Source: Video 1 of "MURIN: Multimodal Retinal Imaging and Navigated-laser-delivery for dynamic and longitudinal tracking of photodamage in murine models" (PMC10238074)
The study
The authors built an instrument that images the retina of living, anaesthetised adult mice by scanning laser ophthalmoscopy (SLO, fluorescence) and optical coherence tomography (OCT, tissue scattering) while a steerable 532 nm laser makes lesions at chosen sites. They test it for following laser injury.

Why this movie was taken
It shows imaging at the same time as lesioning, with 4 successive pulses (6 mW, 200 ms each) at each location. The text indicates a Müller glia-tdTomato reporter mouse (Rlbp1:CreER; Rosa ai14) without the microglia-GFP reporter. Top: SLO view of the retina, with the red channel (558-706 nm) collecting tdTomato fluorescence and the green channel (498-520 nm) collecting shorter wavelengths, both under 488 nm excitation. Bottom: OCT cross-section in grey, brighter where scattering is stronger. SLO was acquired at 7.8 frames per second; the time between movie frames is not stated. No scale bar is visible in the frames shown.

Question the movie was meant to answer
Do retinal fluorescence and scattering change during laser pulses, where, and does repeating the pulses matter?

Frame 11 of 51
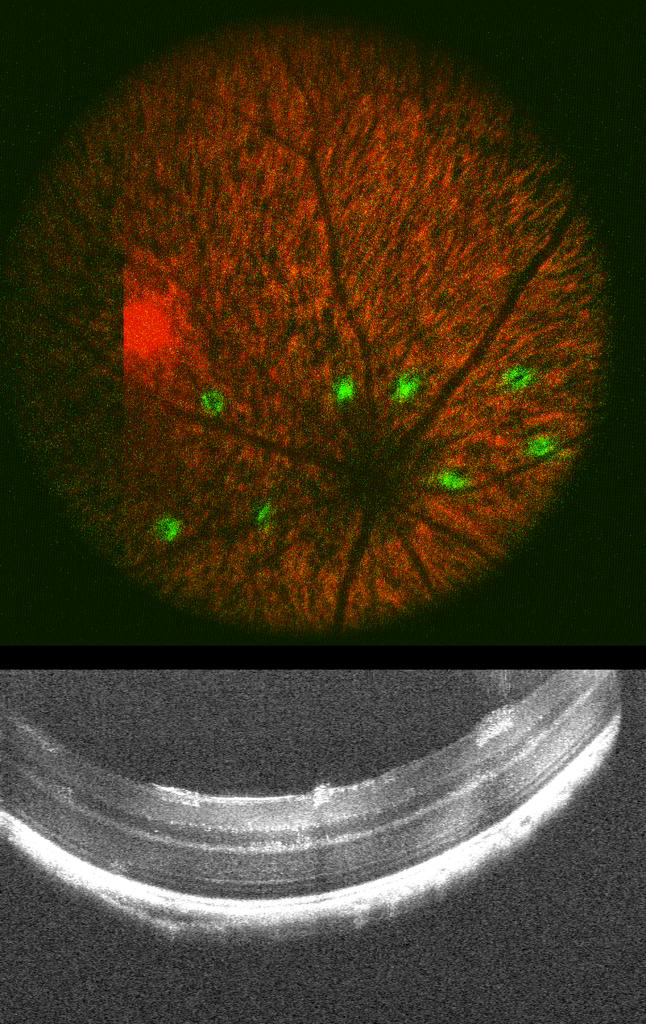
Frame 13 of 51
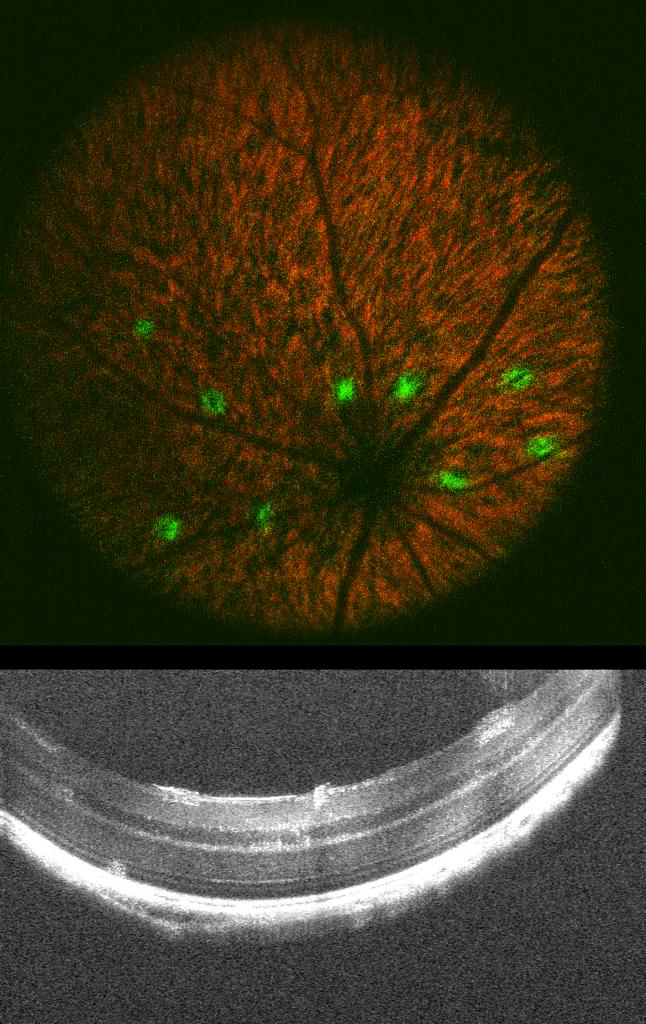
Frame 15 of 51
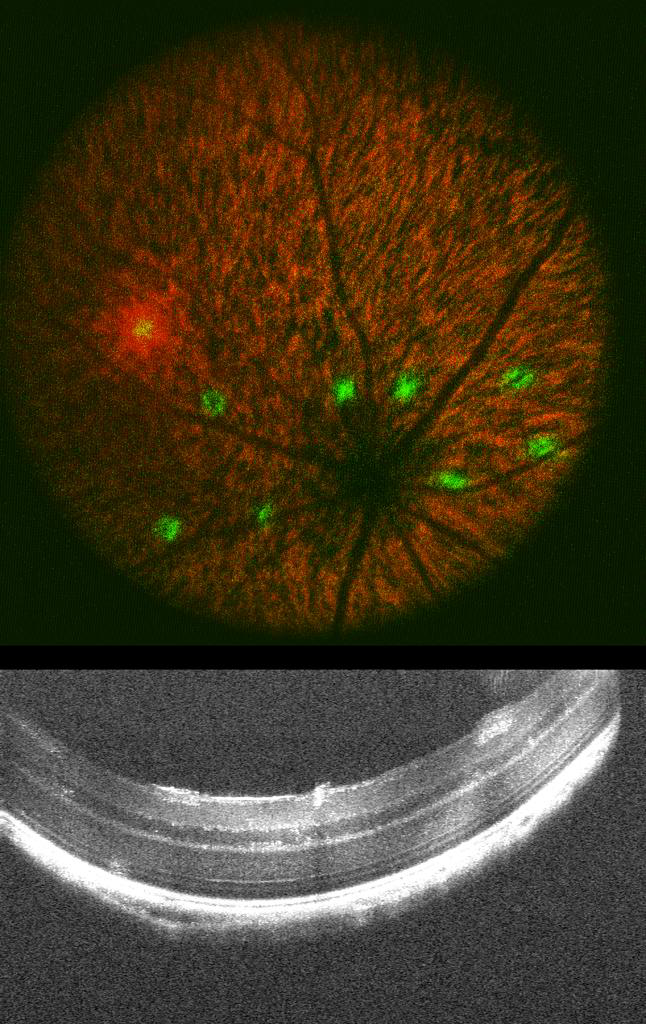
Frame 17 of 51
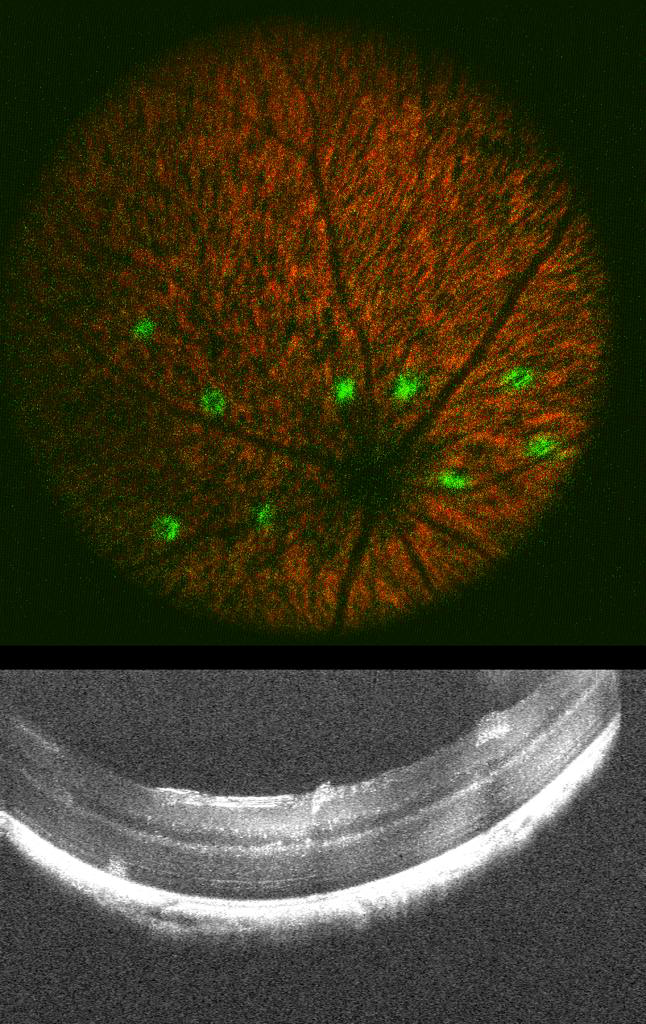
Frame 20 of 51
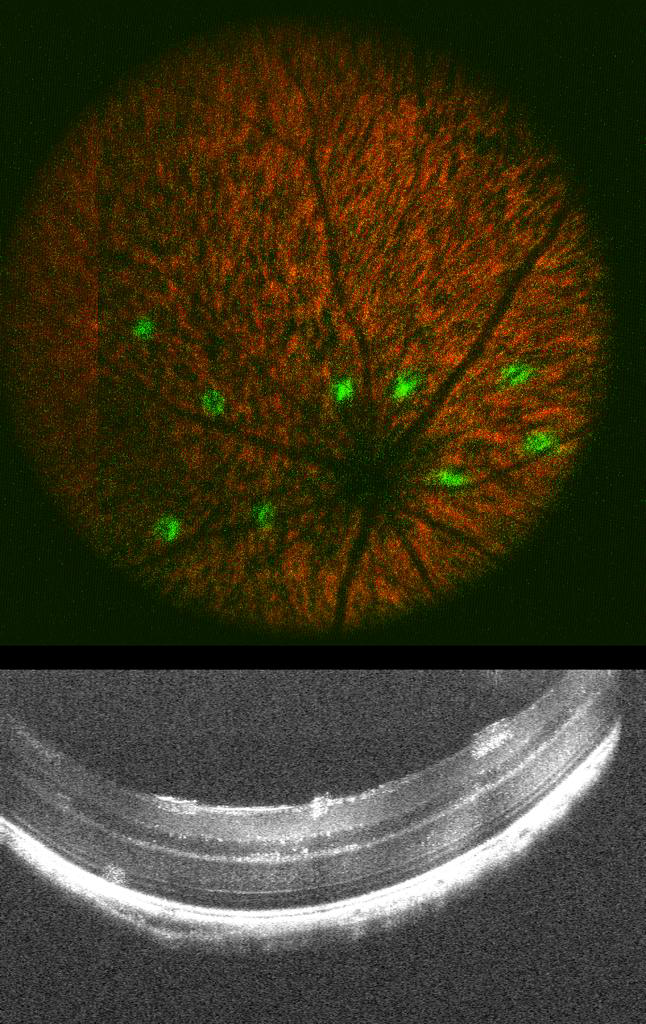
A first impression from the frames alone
Each target exchanges tdTomato emission for lasting short-wavelength emission within one pulse. Seen: once the flare ends, each target has a dark spot in the tdTomato channel exactly where a new short-wavelength patch stands (frames 13, 29, 43). Both changes deepen with later pulses, while surrounding glia return to their earlier level. Established: the background identifies tdTomato in Müller glia, and 532 nm light lies near its absorption peak. Inference: exposed reporter is probably photoconverted or thermally altered, and new protein or recruited cells would be too slow. Bleaching plus heat-altered flavins, outer-segment or pigment material would look the same. This matters because such a patch could be mistaken for GFP-labelled cells arriving at a lesion.

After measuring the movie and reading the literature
Laser pulses turn red-labelled retinal glia green
At 3 of 3 spots where a green laser hit a mouse retina whose support cells carry a red fluorescent protein, red light dropped and a lasting green patch with the same fine pattern appeared after the first pulse; the authors already report this as colour conversion of the protein.

When the 532 nm laser strikes a retina whose Müller glia carry tdTomato, the struck spot loses red emission and gains lasting green emission. This holds at 3 of 3 targets in one eye. What cannot be tested here is the chemistry: there is no reporter-negative eye, spectrum or lifetime.

Seen: after one pulse, target red relative to surround falls to 0.85, 0.775 and 0.776 of its earlier value. The lowest of 300 unlasered spots was 0.91, and targets not yet hit stayed at 0.98-1.01. Green rises about fourfold to fivefold and climbs with later pulses while red keeps falling. Both changes share a centre. Surrounding glia return to baseline at two targets and to about 0.9 around the third. Saturation or channel subtraction does not explain the dark spots. Seven of eight older patches also pair green with reduced red; one, near the field edge, does not.

Which cells emit is well supported. The green gain repeats the pre-pulse tdTomato mosaic at 3 of 3 targets (r = 0.85, 0.89, 0.71; random-place SD about 0.3). Video 3, the only other fluorescence movie, agrees on both doses: 0.84 in the early high-dose area and 0.79 at low dose. A smooth emitter behind the glia should dilute this pattern, yet green contrast is 1.2-1.6 times red contrast in three patch measurements, subject to display linearity.

Measurements against: the high-dose match falls to 0.38 late in Video 3, surviving red there matches no better than chance by the end, and converted green fades at some points. Movement and focus shift are likely reasons, not proven. Histology shows green in inner retina but also a strong band at the pigment epithelium, so a minor endogenous contribution remains possible. Photoconversion, heat damage and release of residual green chromophores would look alike.

None of this is new in substance. The source paper names the effect tdTomato photoconversion, reports its increase with each pulse in this movie, and uses mice without microglial GFP to show that the green is not microglia. Figures 5, 6A and 7 display it, with persistence at seven days, and the Discussion claims the first observation in living retina. Conversion of an orange protein by light was already known. Only the per-pulse numbers and the texture and contrast tests are added; they partly substitute for the missing reporter-negative control. The finding is real, reasonably interpreted and already reported.

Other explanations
1. Bleaching plus endogenous green emission (flavin, outer segment, RPE) as main source: about 8%; a minor share is likely. For: RPE green band in histology, outer-retinal scattering, one older patch without red loss. Against: tdTomato texture at 3 of 3 targets and undiluted contrast in 3 of 3 Video 3 measurements. Decisive test, a reporter-negative eye, cannot be run.

2. Acceptor bleaching unmasking residual green chromophores in tdTomato (FRET dequenching): about 8% as an important share. It would have the same texture, so no test here separates it from conversion. Green rises early relative to red loss (A: over half its gain but under half its red loss in pulse 1), which does not favour it; display may be non-linear. It counts as altered reporter, not a different cell source.

3. Recruited GFP microglia or new protein: under 1%. Onset within a few frames, and the paper says these mice lack the GFP reporter.

4. Rendering, cross-talk subtraction or gain artefact: under 2%. Unlasered spots and far retina stable, positive noise correlation, little saturation; separate detector panels in Fig. 7 agree; Fig. 1 shows separate filters.

5. Focus or displacement: real in Video 3 (patch about 8 px, control about 3 px) and may add to red loss or fading, but cannot create green.

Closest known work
Nearest: PMC10238074 (opened), the source paper: same movie, same claim. Left as new: only per-pulse numbers with null spots, and the texture and contrast tests.

PMC3153906 (opened, passages): mOrange2 orange-to-red photoconversion in droplets and cultured cells, citing Kremers 2009 on orange and red proteins (not opened). Same kind of effect, different protein and direction.

PMC8775990 (opened, passages): multiphoton bleaching of tdTomato in bacteria; reference list includes DsRed photoconversion by isomerisation and decarboxylation. No red-to-green tdTomato claim in the passages read.

PMC11543600 (opened, passages): photobluing of organic dyes as an imaging artefact; same caution, different fluorophores.

PMC6392149 (abstract only): laser-induced Hoechst conversion mimicking GFP recruitment; same pitfall, different label.

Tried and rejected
- Red-green subtraction or saturation artefact: rejected.
- First Video 3 texture test at zero shift gave 0.15 at high dose, but the unlasered control also failed (-0.03), so registration was at fault; a shift search gave control 0.81-0.98 and patch 0.38-0.84.
- Small roll null in Video 1 replaced by 2,000 random placements.
- Large smooth endogenous component: dilution of contrast expected, not seen.
- Slow green growth between pulses not pursued: pulse timing, raster timing and codec cannot be separated.
- Ten searches found no earlier in vivo tdTomato red-to-green report besides the source paper; absence from this search is weak evidence.

